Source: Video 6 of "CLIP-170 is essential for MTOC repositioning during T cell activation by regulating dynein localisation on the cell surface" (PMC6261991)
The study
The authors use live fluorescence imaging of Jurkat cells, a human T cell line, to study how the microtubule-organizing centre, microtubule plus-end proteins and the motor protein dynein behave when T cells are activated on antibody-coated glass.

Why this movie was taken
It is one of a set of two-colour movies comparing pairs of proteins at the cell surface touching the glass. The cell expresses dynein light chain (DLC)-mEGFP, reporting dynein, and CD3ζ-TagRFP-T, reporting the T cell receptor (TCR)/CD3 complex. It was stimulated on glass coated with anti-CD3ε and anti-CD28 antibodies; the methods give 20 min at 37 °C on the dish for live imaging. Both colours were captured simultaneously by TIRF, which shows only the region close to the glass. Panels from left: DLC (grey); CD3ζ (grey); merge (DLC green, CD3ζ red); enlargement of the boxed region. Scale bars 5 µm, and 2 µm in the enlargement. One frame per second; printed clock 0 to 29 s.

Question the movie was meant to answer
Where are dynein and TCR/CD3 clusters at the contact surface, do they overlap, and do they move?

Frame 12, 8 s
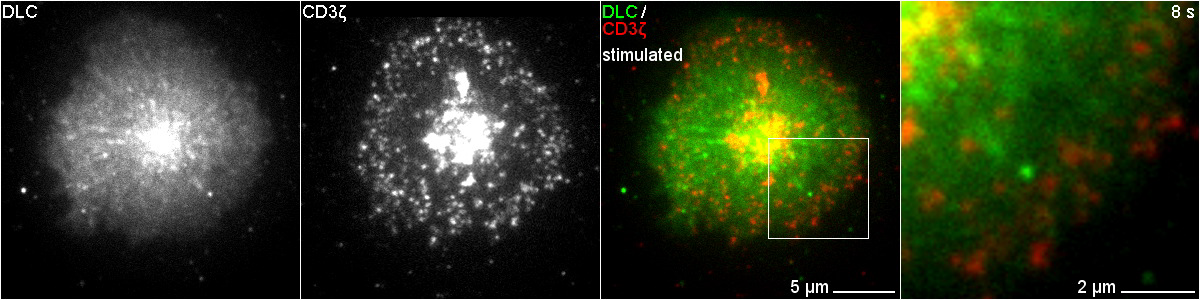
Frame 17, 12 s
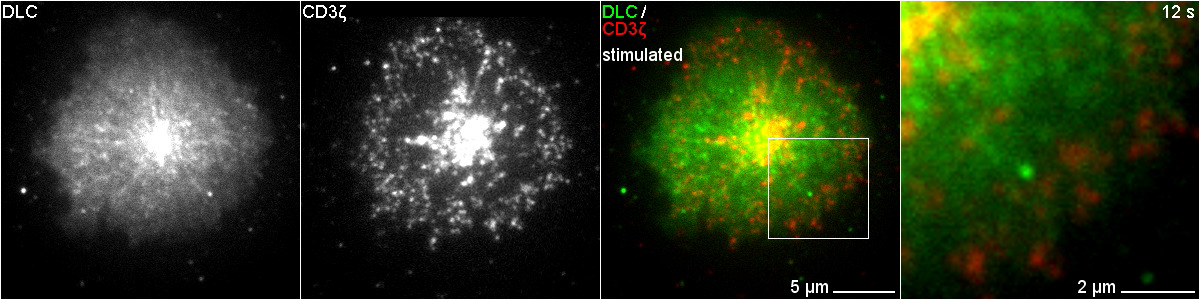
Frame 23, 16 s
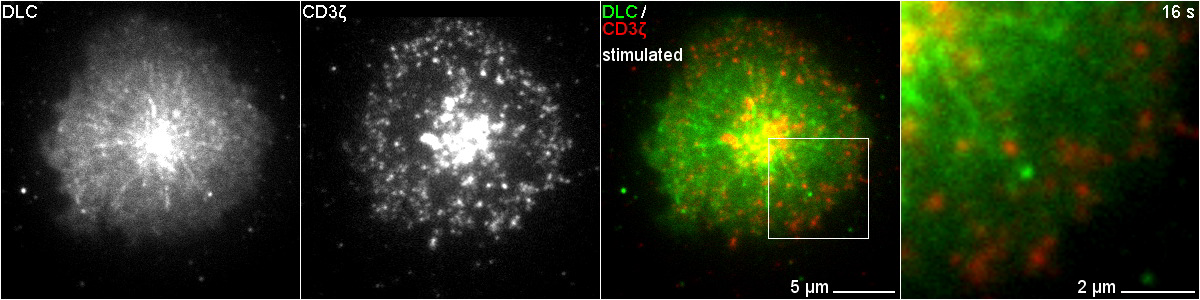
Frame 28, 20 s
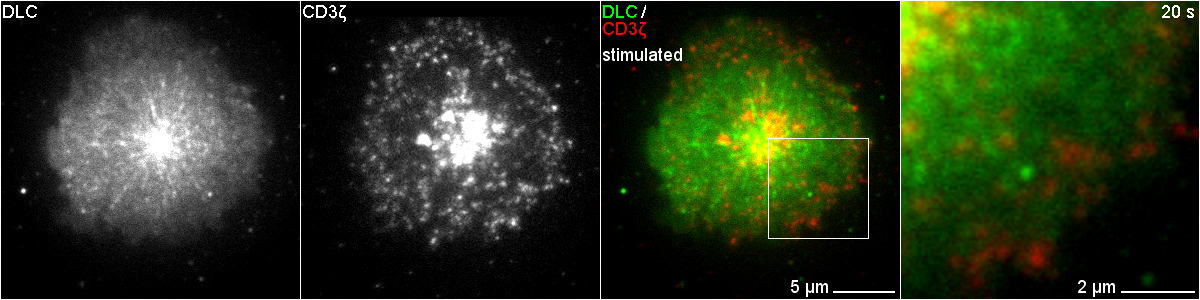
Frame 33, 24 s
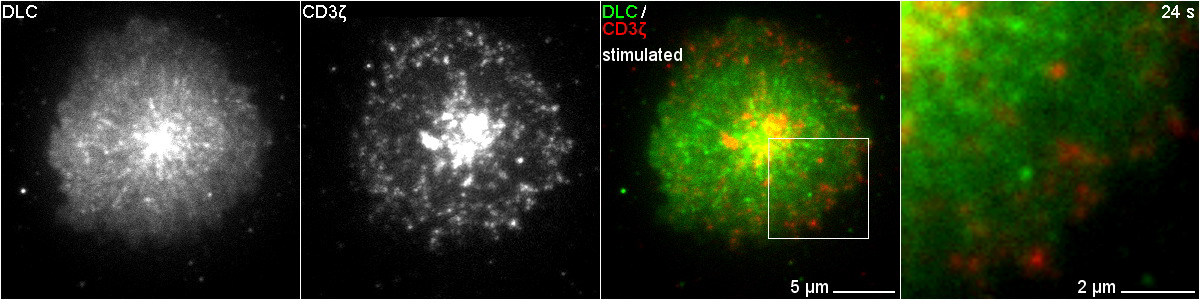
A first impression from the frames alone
Long CD3ζ tubules appear at full length within one frame and are replaced by compact bodies. Seen: a thin CD3ζ line reaches a peripheral spot at 11 s. A different line about 3 µm long is present at 12 s but not seen at 11 s. Both lines are gone at 13 s, leaving two bright compact bodies that are lost by about 18 s. Growing 3 µm in one second would need several µm/s, faster than the roughly 1 µm/s usual for kinesin-1. Inference: either an existing tubule dropped into the TIRF layer, or the membrane moved by a fast or elastic process. The bodies left on both paths suggest pinching or collapse toward the outer end, a possible route for CD3ζ to the outer contact.

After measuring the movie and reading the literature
Receptor-carrying streaks move out; one probably returns
In one activated T cell, two streaks of a T cell receptor subunit reached out from the bright central store, became compact bodies for about five seconds and then both bodies disappeared in the same second, one of them probably sliding back inward along the path it came by.

What cannot be tested comes first: this is one cell at one frame per second, with no tubulin, endosome or surface marker and no unstimulated CD3ζ movie. Membrane type, tracks and motors are therefore inferred.

Activated Jurkat cells keep a bright CD3ζ store at the centre of the contact, with receptor clusters in an outer ring. The first reader saw two lines in the gap and two bodies after them. All four are real: they show in the CD3ζ panel and in the merge, with no splice or focus step.

The claim of full length in one second does not hold. Both lines had a visible source one frame earlier: a separate segment for the first, a stub for the second. The first then occupied successive outward positions at 10, 11, 12 and 13 s, moving about 1.4 µm in the first second. That order survived nine of nine analysis settings, although its length at 11 s varied from 1.5 to 3.0 µm. The second line's apparent 3.4 µm includes clusters already on its path. About 2 µm of tip travel needs no exceptional growth. Whether signal was conserved on the way out depends on the baseline, so some entry into the TIRF layer from above is likely.

Both bodies persisted to 17 s and were gone at 18 s: two of four large losses among 382 transitions. As the second body went, a line of similar signal appeared on its own outward path, and the core brightened one second later. The first body was replaced by an inward streak with 69% of its signal. I tested these matches: in this busy sector, chance gains as large occur beside 9.6% of control spots for the second and 20% for the first. Return is probable for one of two events and unproven for the other. Neither site kept a residue, so delivery by fusion is not supported, though not excluded for the first.

My reading is reversible outward movement of elongated CD3ζ carriers. Dynein light chain did not follow them, and the one other CD3ζ movie shows no such event.

The paper shows a still, apparently of this cell, in Fig. 4f, and plots CD3ζ as immobile in Fig. 4h. Fig. S4 has stills only. CD3ζ vesicles moving in TIRF in Jurkat cells, some towards the centrosome, are published in PMC4838898. What remains new is the elongated form and the out, pause and probable return, in a cell whose cytoplasm was said to be unfavourable to endocytic tubules. It is a small addition to known traffic.

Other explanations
1. Existing tubule dropping into the TIRF layer (first reader's first option): ~0.17 as main cause, and a partial contribution is likely. For: A's signal rises with the early baseline. Against: ordered outward steps and precursors.
2. Growth at several µm/s or elastic snap (first reader's second option): ~0.04. Not required, since sources were already extended; fast recoil at 18 s cannot be excluded at 1 frame/s.
3. Pinching, then delivery by fusion at the outer contact (first reader's route): ~0.05. Against: both sites fall to or below their earlier signal with no residue and B's signal probably reappears inward. Fast diffusion after fusion, or departure into depth, is not excluded for A.
4. Motion blur of unrelated vesicles or aligned spots: ~0.07. For: exposure time not found in the passages read; inward gains by chance are common (20% and 9.6%). Against: ordered chain for A and body formation in 2 of 2.
5. Splice, focus or plasma-membrane fold: ~0.02. No such change seen.

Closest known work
Nearest: PMC4838898 (opened). Jurkat CD3ζ-mCherry on anti-CD3/CD28, TIRF at 100 ms: vesicles enter and leave the TIRF plane, some move to the centrosome, probably on microtubules. Same cargo, cell line, surface and method. Left as new: elongated shape, and a run out, ~5 s compact pause and probable return.
PMC5913236 (opened): TCRζ/flotillin endosomes move continuously between synapse periphery and centre and TCRζ stays in endosomes for minutes. Same two-way traffic; confocal about every 10 s, no tubules described in passages read.
PMC6763463 (opened): TCRζ vesicle fusion in TIRF; says T cell cytoplasm is unfavourable for endocytic tubules. Fusion is scored there; none is shown here.
PMC5964120 (opened): VAMP7/LAT vesicles move on microtubules between microclusters and dwell there. Different cargo; round trip not seen in passages read.
PMC9081326, PMC9845747 (opened): general motor-driven recycling tubules and bidirectional endosomes. PMC6605799 (opened): post-Golgi carriers, other cells.
Search results only: PMC4021352, PMC7265453, PMC10374013, PMC8790036.

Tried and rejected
Splice, focus and drift. Oriented line filter: equal hits on positive and inverted images (S6 1279 and 1286; S5 407 and 351), unusable. Signal matching on return: failed its null for A (20%), suggestive only for B (9.6%), with loose search boxes. Signal conservation on the way out: baseline-dependent, so withdrawn as firm support. Conservation from lobe to lines: the lobe is partly saturated and loses more than the bodies gain. DLC enrichment: none found, sensitivity untested. An irrelevant paper was opened by mistake.

